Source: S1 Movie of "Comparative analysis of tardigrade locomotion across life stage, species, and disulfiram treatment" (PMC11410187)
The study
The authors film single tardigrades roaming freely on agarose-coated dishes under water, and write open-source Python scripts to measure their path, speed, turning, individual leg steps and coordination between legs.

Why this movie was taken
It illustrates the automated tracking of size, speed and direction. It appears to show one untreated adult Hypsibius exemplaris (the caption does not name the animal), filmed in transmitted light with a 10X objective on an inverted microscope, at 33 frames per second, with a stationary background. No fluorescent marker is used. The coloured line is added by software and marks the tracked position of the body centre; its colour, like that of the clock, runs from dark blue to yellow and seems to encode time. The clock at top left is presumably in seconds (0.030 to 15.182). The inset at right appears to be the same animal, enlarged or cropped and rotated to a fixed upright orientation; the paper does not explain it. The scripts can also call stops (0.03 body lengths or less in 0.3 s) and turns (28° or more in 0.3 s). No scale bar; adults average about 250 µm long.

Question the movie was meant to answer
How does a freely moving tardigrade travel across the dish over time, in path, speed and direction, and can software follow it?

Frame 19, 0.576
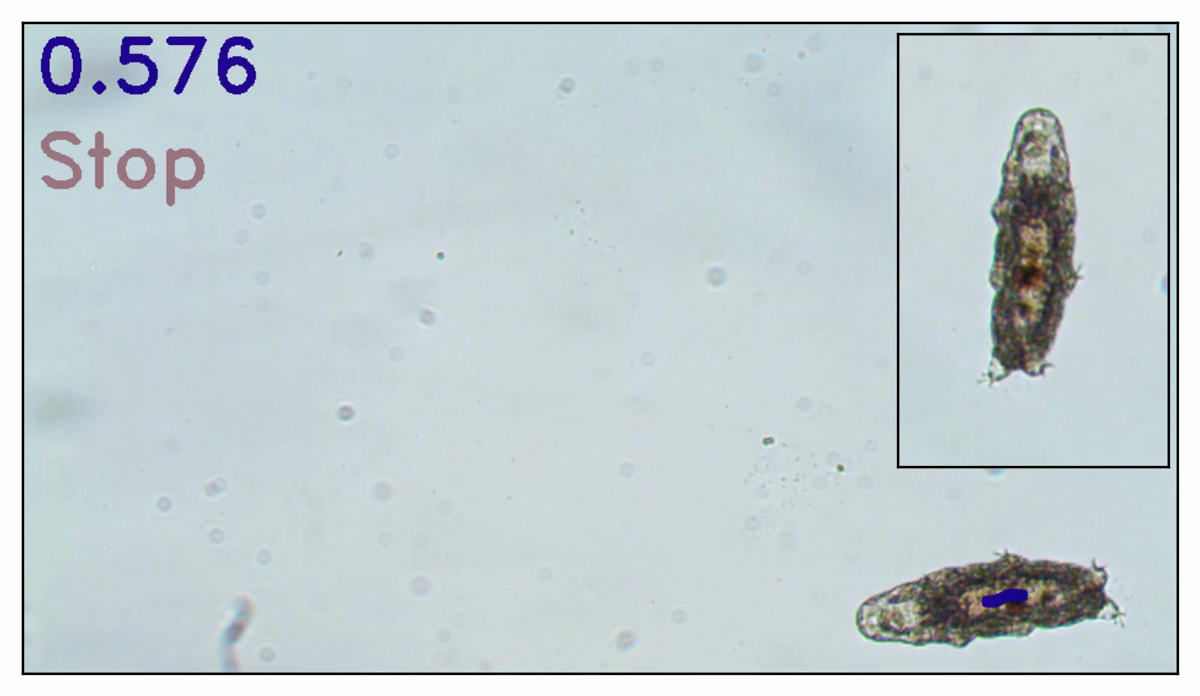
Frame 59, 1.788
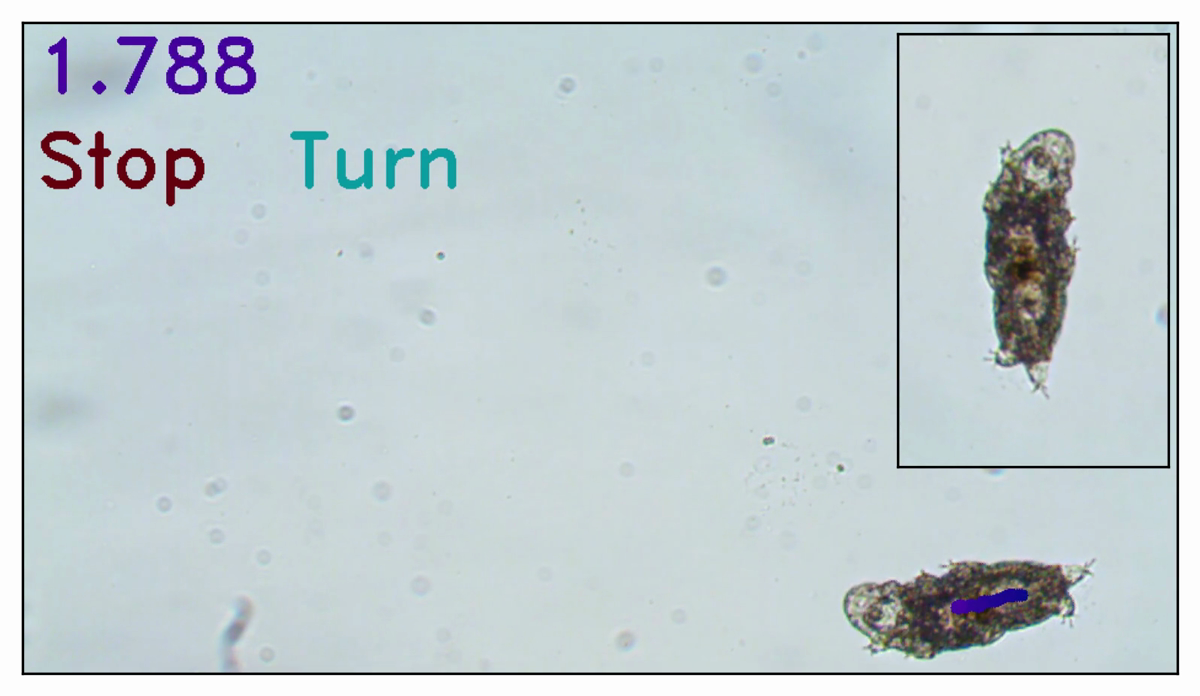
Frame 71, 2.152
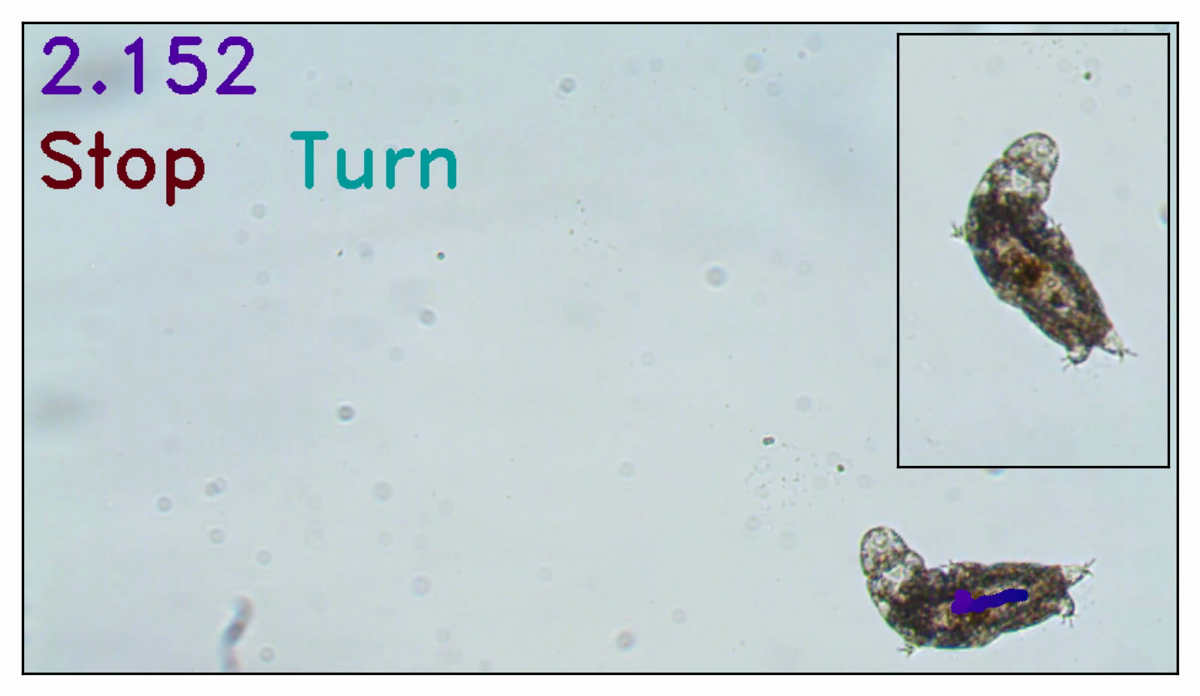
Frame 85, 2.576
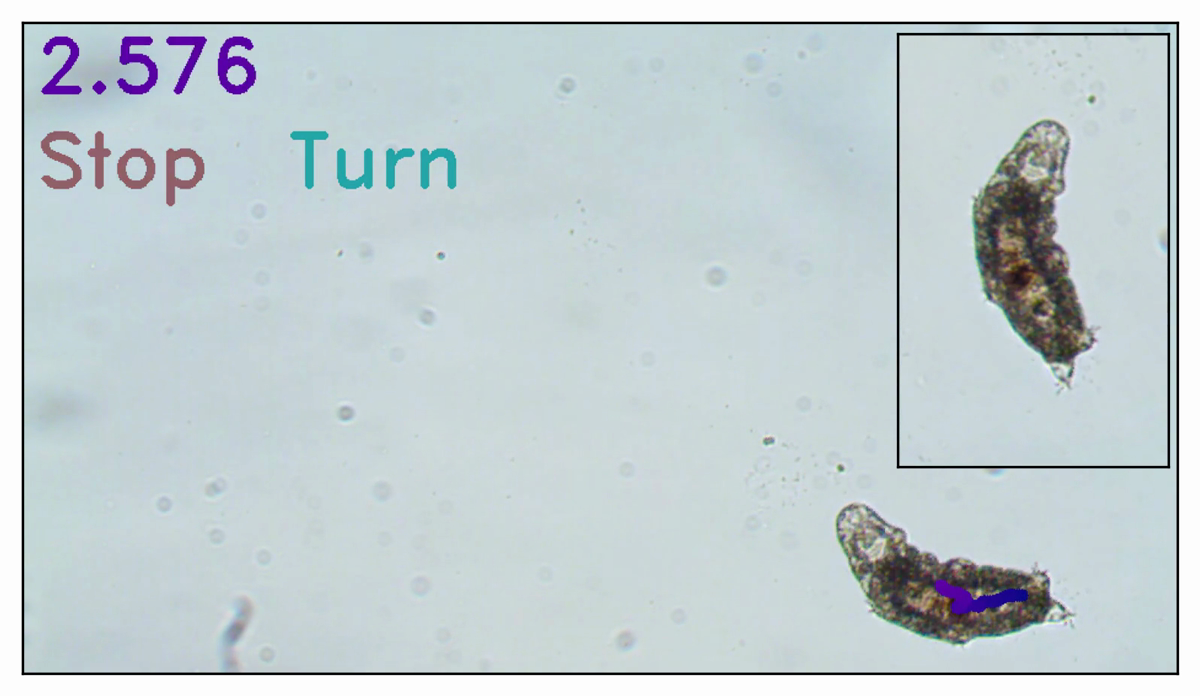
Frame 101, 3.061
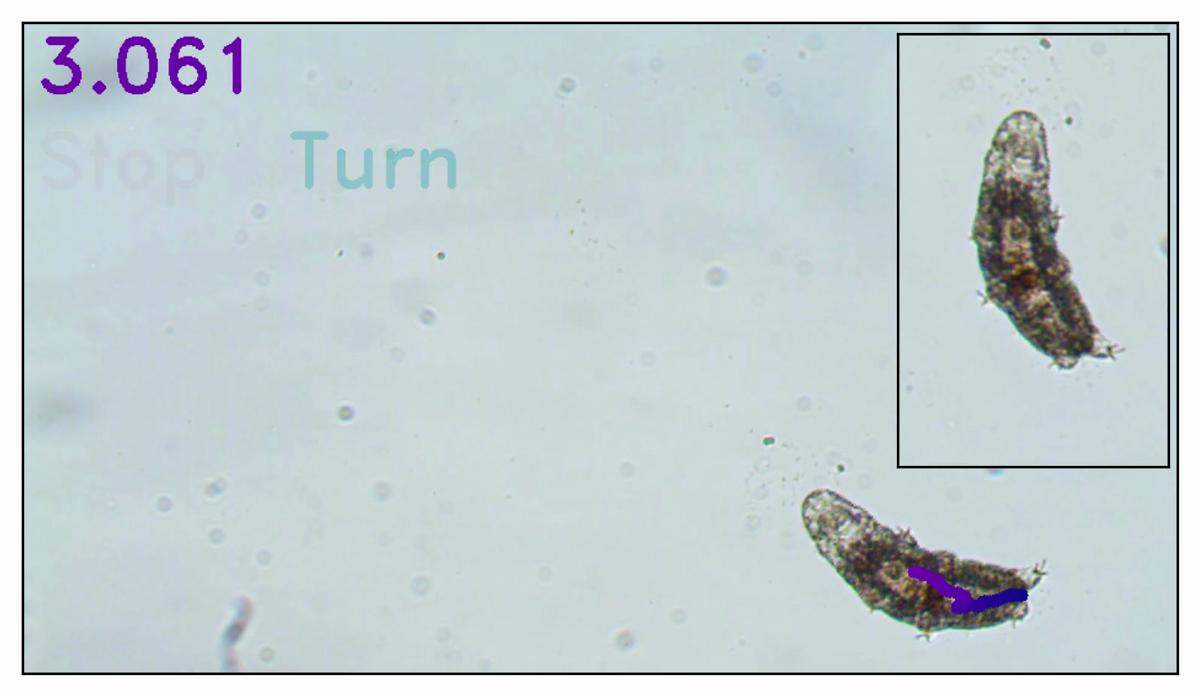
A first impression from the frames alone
Every timed hind-leg reset falls at a speed peak; near-stalls come while both hind legs hold. Seen: the notes timed 31 hind-leg resets after 0.4 s, all within about one frame of a peak in body speed. Near-stalls come while both sets of hind claws keep their places. Known: this pair is thought mainly to grasp. Inference: the hind grip may act as a brief tether, so each release gates a pulse of forward travel. Alternatively, one rhythm drives the hidden front legs and the hind legs together, or the drawing-in of a hind leg shifts the body outline and so the computed centre.

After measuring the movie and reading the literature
Tardigrades surge forward as hind claws let go
In this film a walking tardigrade moves in roughly two surges a second, and 30 of its 31 hind-leg swings come within a tenth of a second of a surge; whether letting go with the hind claws causes the surge is untested.

The cause could not be tested: no movie interferes with the hind grip, leg force is invisible, and 33 frames per second barely resolves the order of events. What follows is timing.

A tardigrade on agarose seems to glide behind its six walking legs while the backward-pointing fourth pair trails. The movie shows instead that it advances in pulses, each accompanying the swing of one hind leg.

The first worry was that drawing in a hind leg merely shifts the computed centre. I rebuilt the animal without its coloured trail and followed gut, pharynx and rear trunk. All pulse together; gut speed matches centroid speed at r=0.95. The body really surges, typically between about 26 and 86 px/s.

Of 31 hind swings after 0.4 s, 30 fall within three frames of a gut-speed peak, against about 40% by chance; 19 fall within one frame. The authors' raster for this clip gives an independent check: body speed rose at 28 of 28 rear-leg onsets. First- and third-leg swings show no significant effect, second-leg swings a weak one. Rear onsets predict 56% of held-out variation in gut speed; the six walking legs predict none.

In S2, 78 of 88 scorable hind swings carry the surge, significantly in five of six animals: adult, juvenile, Ramazzottius, control and disulfiram-treated, one of each. The sixth was poorly registered and not significant. There was no case where the effect should be absent.

Is the hind claw a brake? It begins to creep while the body is slowest and leads the body's rise by about half a frame. Speed is lowest with the holding leg most stretched. But several measurements speak against a strict tether. Only 62% of slow frames have both claws holding, or 43% by the authors' raster. Two rear stands ran at 45 and 53 px/s, and within both-hold frames stretch does not predict speed. Frames with a moving hind claw are 80% of the time and 89% of the distance, so gating of total travel is modest. At most the grip is a yielding brake. A shared rhythm timing front-leg thrust and hind release together remains a serious rival.

The paper holds both ingredients for this clip, but its plotted speed is smooth at this scale, and the figures and text I read compare rear legs with other legs or with average stride speed. Several figures and both tables were not opened, nor was the 2021 tardigrade gait paper available. Within that limit the link appears unreported. The pulses and their lock to the hind pair are solid in these animals; the brake is an inference.

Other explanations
1. Common rhythm: one neural rhythm times lateral-leg thrust and hind swings. For: the paper shows rear swings coupled to lateral swings (Fig 5); second-leg onsets have a weak effect (p=0.016). Against: lateral onsets explain no held-out variance. Onsets do not measure stance force, so it stands. About 35%.
2. Reverse causation: a thrust surge strips the hind claw off. For: near-simultaneous. Against: claw creep starts while the body is slowest; claw rise slightly first. About 14%.
3. Outline artefact. Against: same pulses in gut, pharynx, trunk, leg-free core. Under 1%.
4. Chance, duplicate frames or compression. Against: shift null for peaks and jitter null, 28 of 28 onsets, 5 of 6 S2 animals. About 1%.
5. Concertina shortening. Against: pharynx-trunk distance shows no comparable pulse. About 1%.

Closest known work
Nearest opened: PMC11410187 (source): same clip, same rear swing times, rear patterns against average speed. Left as new: pulsing of body speed within the stride, and its lock to hind swings rather than to the other legs.
PMC8427173 (opened at passages): stepping rules including H. exemplaris; average speed, duty factor, phase; no within-stride speed in the passages read.
PMC6837179 (opened at passages): leg-IV muscles; cites grasping as a proposed main function of leg IV; no release kinematics in the passages read.
PMC12015574 (abstract opening only): caterpillar crawling as elasticity against adhesion; a similar idea in another animal and gait.
PMC6837196 (abstract opening only): high-speed kinematics of an onychophoran leg.
Nirody et al. 2021 (original tardigrade gait paper) did not appear in the searches and was not read: the main gap in the novelty claim.

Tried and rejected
Centroid artefact: rejected with internal landmarks. Duplicate frames as cause: rejected. Circular-shift test of onset averages: not significant and weak on a periodic gait, so I used jitter contrast and cross-validated regression. S2 tip-against-body correlations share registration error; replaced by body-frame swings. Simple leash law within both-hold frames: not found. S3: not measured, one frame in four.

